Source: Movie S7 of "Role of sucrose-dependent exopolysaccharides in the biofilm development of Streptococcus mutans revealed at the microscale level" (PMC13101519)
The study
The authors grow the dental caries bacterium S. mutans (ATCC 25175) in flow cells at 37 °C and follow biofilm development by microscopy, to test what the sticky polysaccharides (mainly glucans) made from sucrose do in it.

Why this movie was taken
It is part of the description of the inside of older biofilms, where regions enclosed by merged colonies are found near the substrate. It looks at bacterial cells within such a region. The strain and medium are not stated for this file; the matching experiments use wild type in BHI broth + 1% sucrose. Single grey panel, apparently bright-field with a 100× oil objective; no fluorescent marker is seen. The field is about 132 µm wide; scale bar 10 µm. There are 25 frames; the frame interval and biofilm age are not given, and no clock is printed. The paper does not say what the larger round dark or bright spots are.

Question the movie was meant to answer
How do bacterial cells inside the enclosed region behave over time, and what does this say about the material there?

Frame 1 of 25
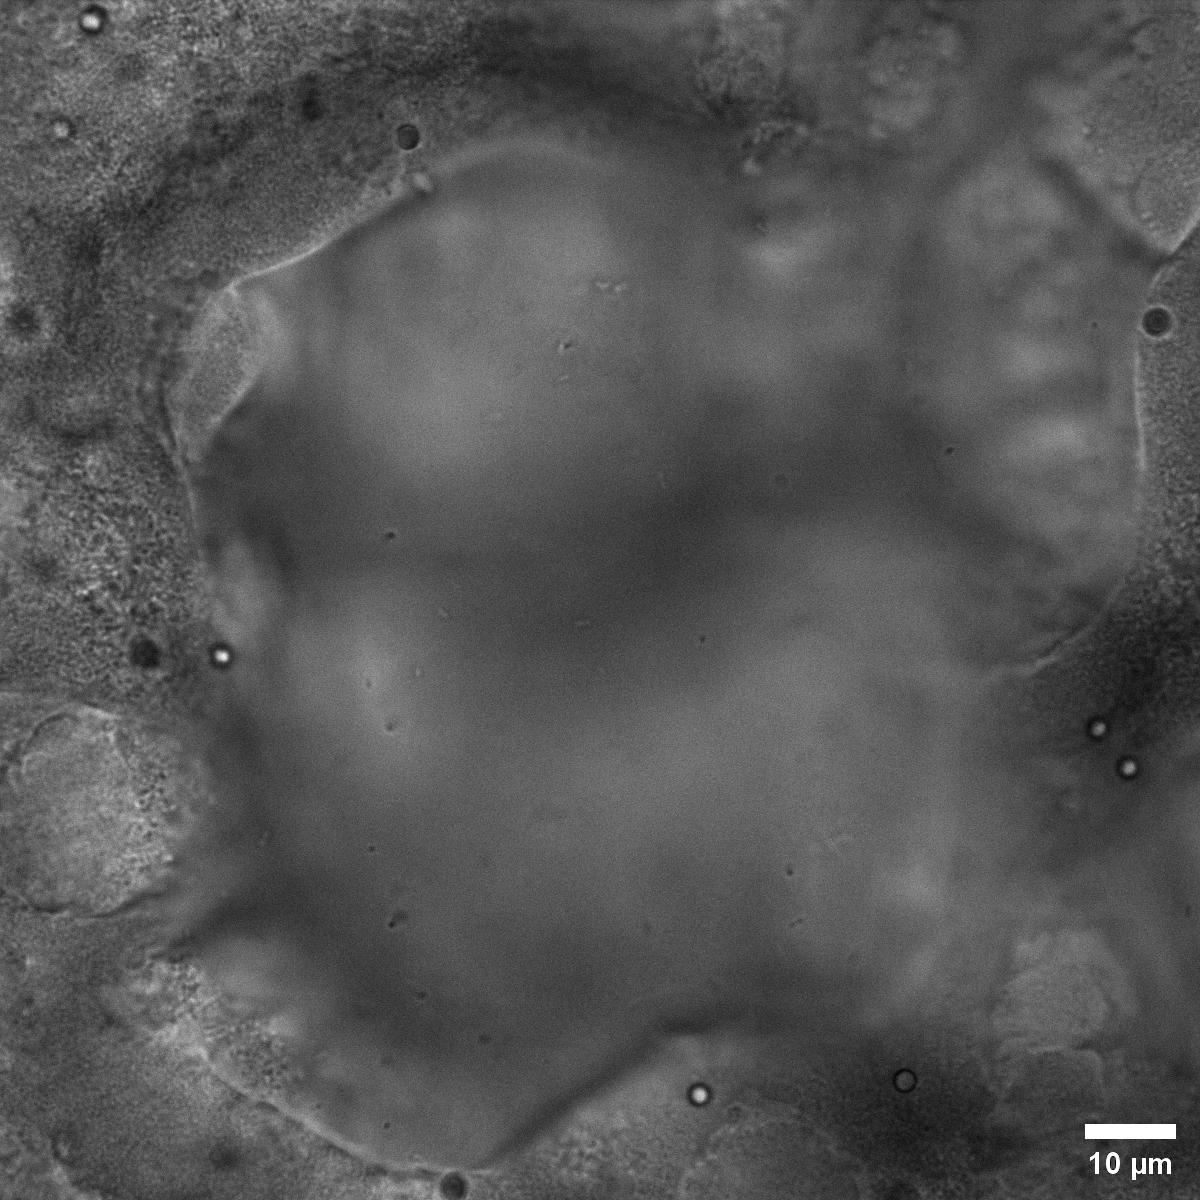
Streptococcus mutans has built a mature biofilm here, in which neighbouring colonies have merged around a pocket roughly 100 µm across near the substrate. Dense, granular masses of packed cells form the walls, with sharp margins where a colony ends and rounded colony lobes behind. The pocket itself is nearly empty: only a few dozen small specks, about a micrometre across, lie scattered through it, singly or as pairs and short rows, as expected of cocci that divide in chains. The broad shading across it is probably out-of-focus biofilm above.

From other work, S. mutans secretes glucosyltransferases that split sucrose and polymerise its glucose into soluble and water-insoluble glucans, which glue cells to surfaces and to each other. Because transparent glucan gives little contrast in bright field, the pocket could hold liquid or a polysaccharide gel, and this frame cannot tell which.

The isolated cells therefore serve as natural probes. S. mutans has no flagella, so a free coccus in watery fluid should jiggle and wander by Brownian motion or drift with any flow, whereas one in a gel should stay caged. Growth would show as lengthening chains. A single frame shows only their starting arrangement: sparse, dispersed and at differing focal depths.

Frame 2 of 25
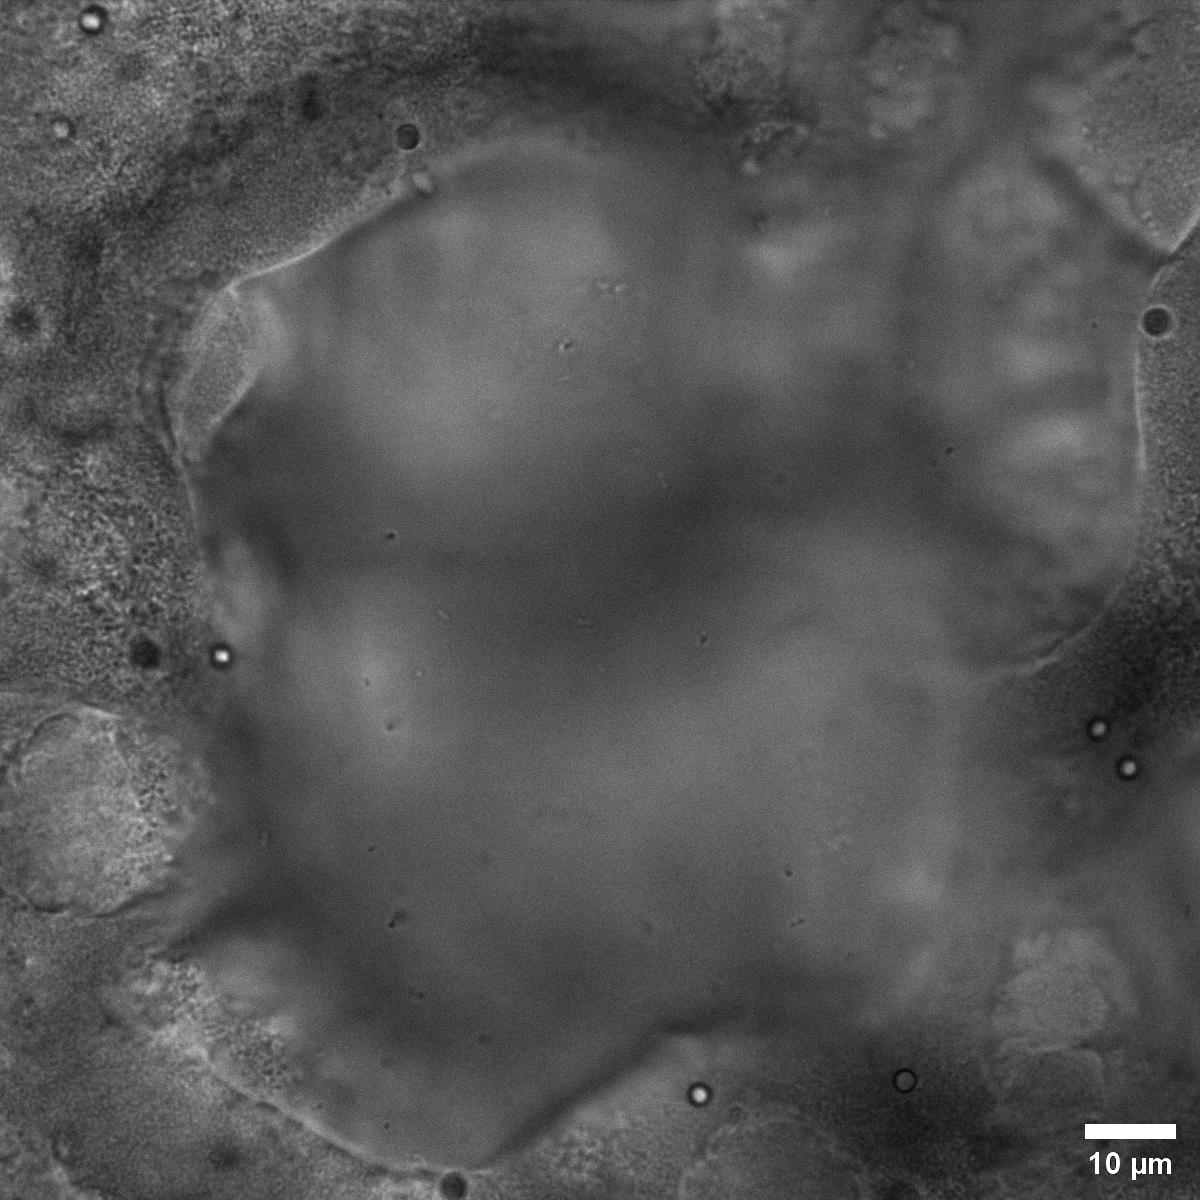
The cells in the enclosed pocket already look like two kinds. The close pair in the upper pocket, the small cluster near the lower-left wall and several single specks keep their positions as exactly as the colony walls do, so they are probably stuck to the glass. Other cells have shifted by 0.1–0.4 µm, and one or two in the lower left look slightly turned or more elongated. Because neighbouring free cells do not shift together, this looks like local thermal jiggling rather than flow through the pocket.

A free micrometre-sized coccus in water would diffuse roughly a micrometre in a second. Steps this small would therefore suit a watery fluid if frames are about a tenth of a second apart or less, and a much thicker fluid or a soft gel if they are seconds apart. With the interval unknown, one step cannot choose between these. No growth or division is evident.

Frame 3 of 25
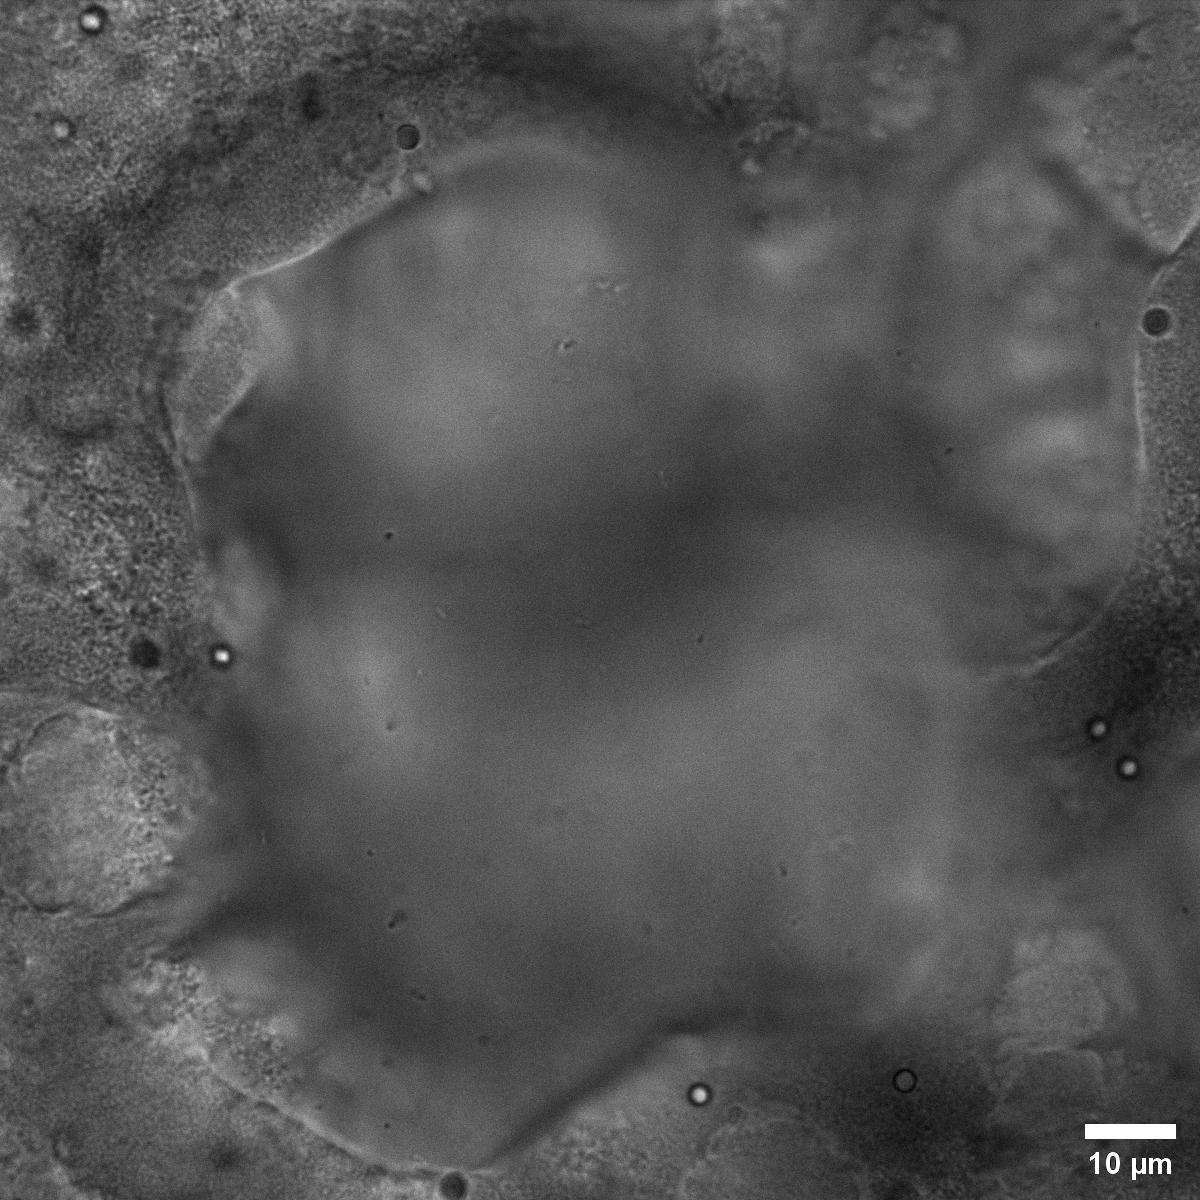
The free cocci keep jiggling, now by about 0.1–0.5 µm in one interval, while the upper pair, the lower-left cluster and the colony walls again do not move. The largest steps are by two cells in the lower right of the pocket.

The free cells also seem to move in depth and to turn: one in the upper right of the pocket has come into focus, and one near the centre looks more tilted. This makes firm attachment to the glass unlikely for those cells and suggests they are suspended in something that lets them rock.

Many of the free cells share a slight sideways shift toward the left wall, including the two in the lower right but hardly those nearest the lower-left wall. A weak drift of the fluid is possible, as is chance; the fixed specks cannot decide, because attached cells would not follow a current.

A viscous or watery fluid imaged at short intervals and a loose gel would all look like this so far. No cell has visibly divided.

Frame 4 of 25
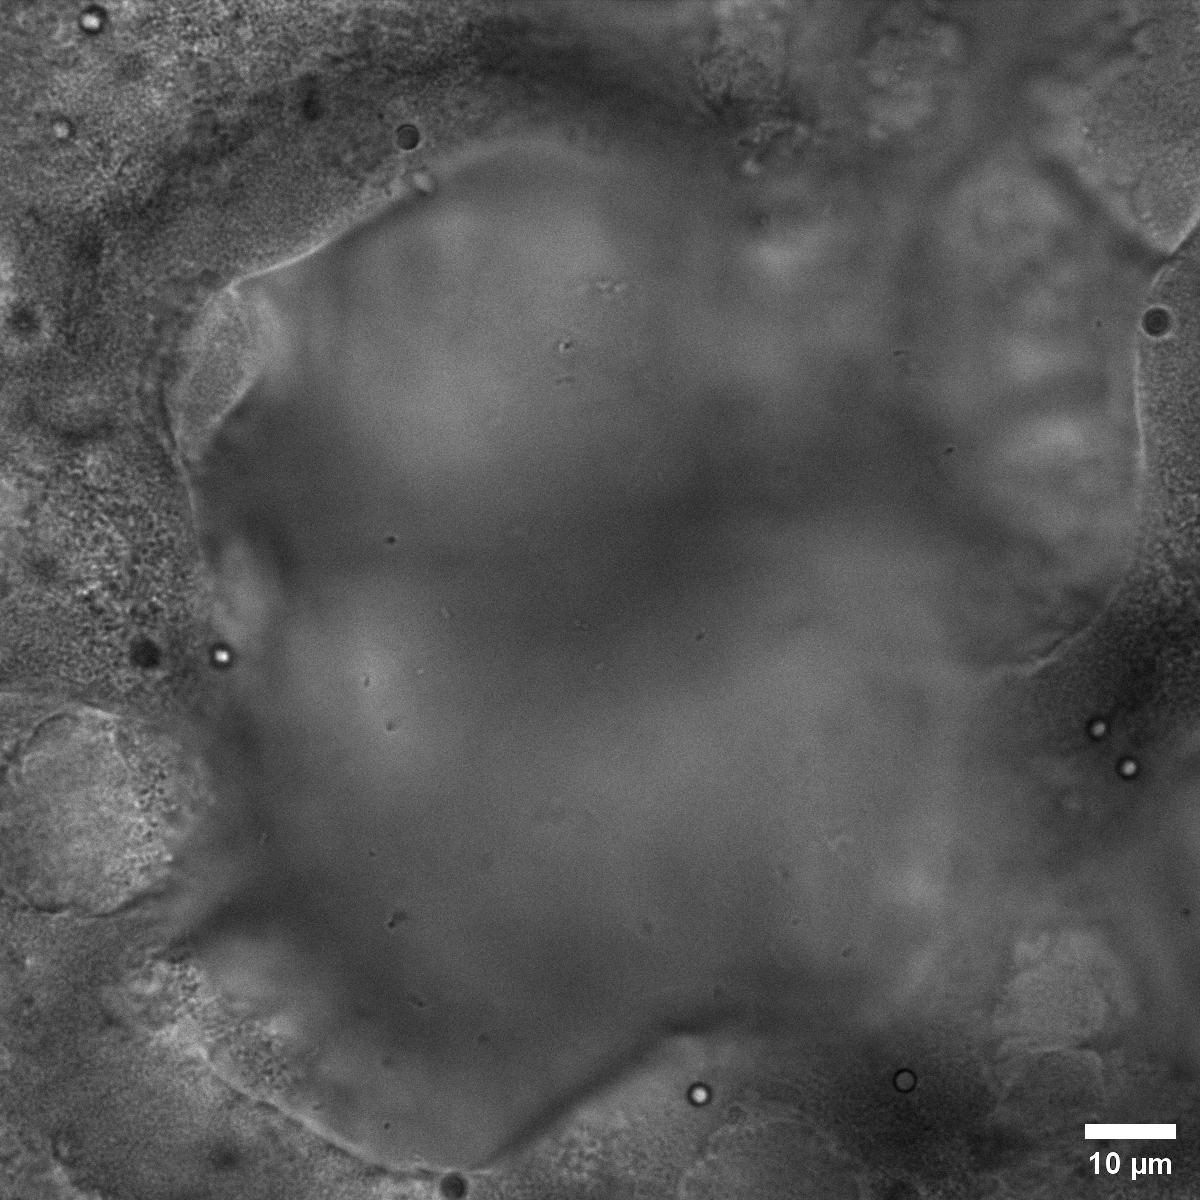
The free cocci are moving in depth as well as sideways. Below the close pair in the upper pocket a short row of cells has come into view, while a cell a little above the centre has faded. The colony margins keep the same sharpness, so a focus change is unlikely; these cells have probably crossed the thin focal plane. The isolated coccus in the left half of the pocket has shifted by about 0.5 µm, whereas the upper pair and several single specks stay fixed, as before.

The slight sideways shift that many cells shared in the last interval has not continued, so it was probably chance rather than a steady current.

The mixture of moving and unmoving specks fits a fluid holding suspended cells above others attached to the glass. A stiff gel throughout the pocket is unlikely, though a loose gel with uneven mesh is still possible. Whether the displaced coccus returns or keeps wandering will help separate these. No division is evident.

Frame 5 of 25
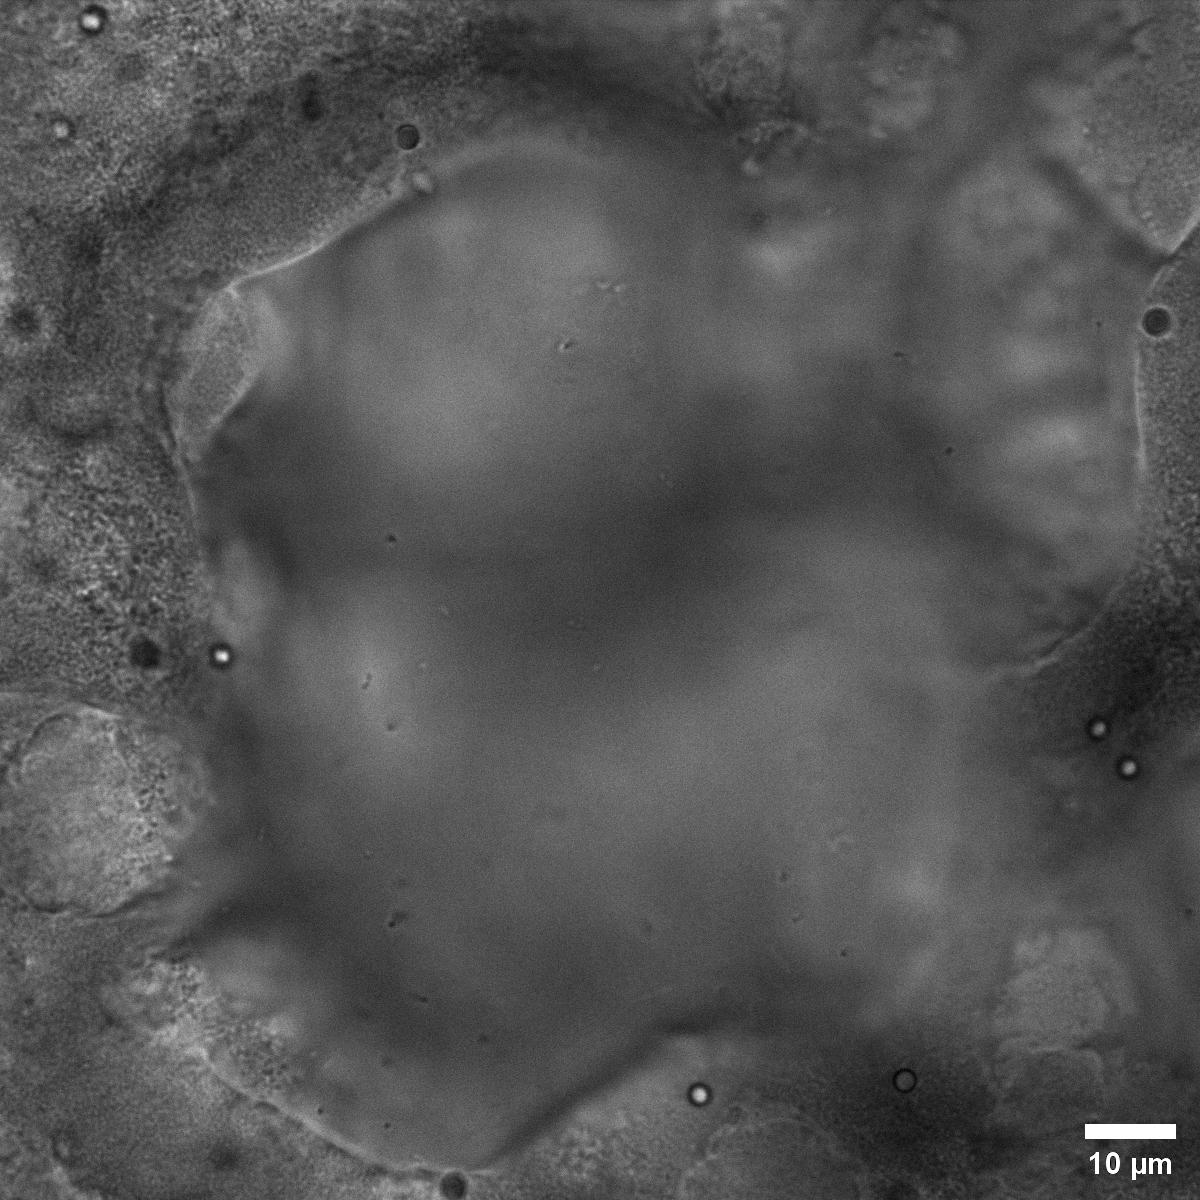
The suspended cocci are turning and bobbing as well as drifting apart. The isolated coccus in the left half, which made the larger step last time, has stayed at its new position within about 0.2 µm. Below it, a cell that looked like a short speck now appears as a two-lobed pair. The pair has probably tipped from upright toward the focal plane; elongation or division is less likely, since the other cells show no growth.

Cells also keep moving through focus: the distinct one right of centre has disappeared, while one in the lower right has darkened. A faint cell left of centre has shifted by 0.7–0.8 µm, yet the cells next to it moved little and in other directions.

Unequal, independent steps with rotation are what Brownian motion in a fluid produces, although loose cages in a gel would allow the same over so few frames. Longer tracks are needed.

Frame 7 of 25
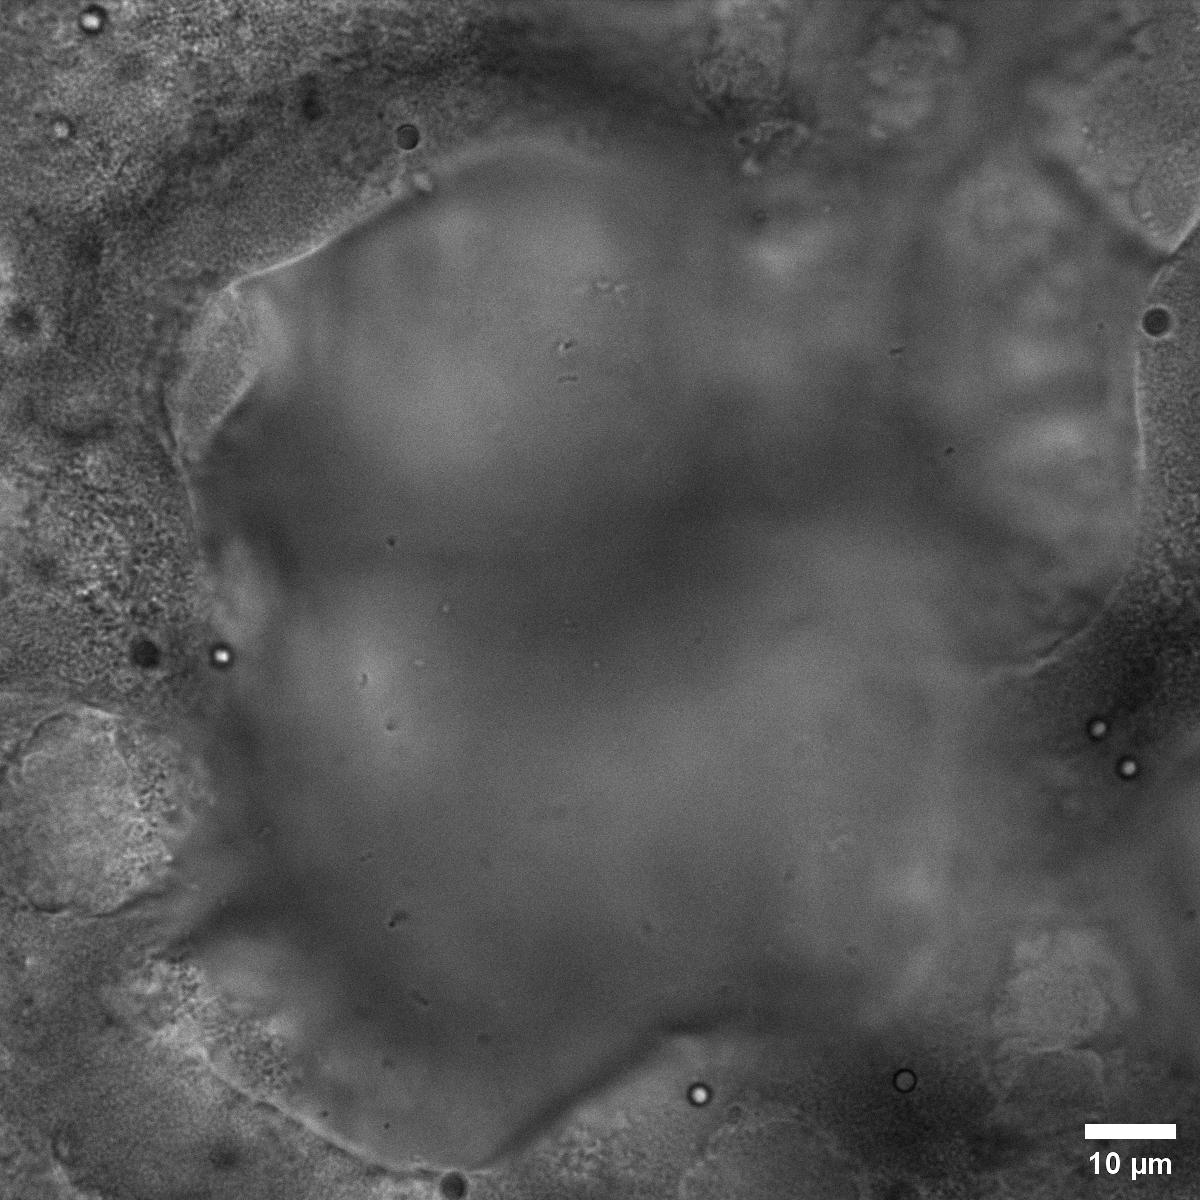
The cocci in the pocket keep turning and bobbing independently. The two-lobed pair in the left half is now a slimmer, steeper body, still elongated. The isolated coccus above it briefly appeared elongated and is compact once more. Both are therefore probably pairs tipping relative to the focal plane, and division is not needed to explain their shapes.

Motion in depth also reverses. The short row just below the upper pair, glimpsed earlier and then almost lost, has returned and stayed visible, and a cell right of centre reappeared before fading. These are probably the same cells, though identity is uncertain once they leave focus.

Two cells in the lower right have moved roughly 0.5–0.9 µm the same way, but a third close by moved less and in another direction, so this is probably coincidence between random walks rather than a local current. Some free cells now lie 0.7 µm or more from where they began, as random steps in a fluid would produce; a loose gel is not yet excluded.

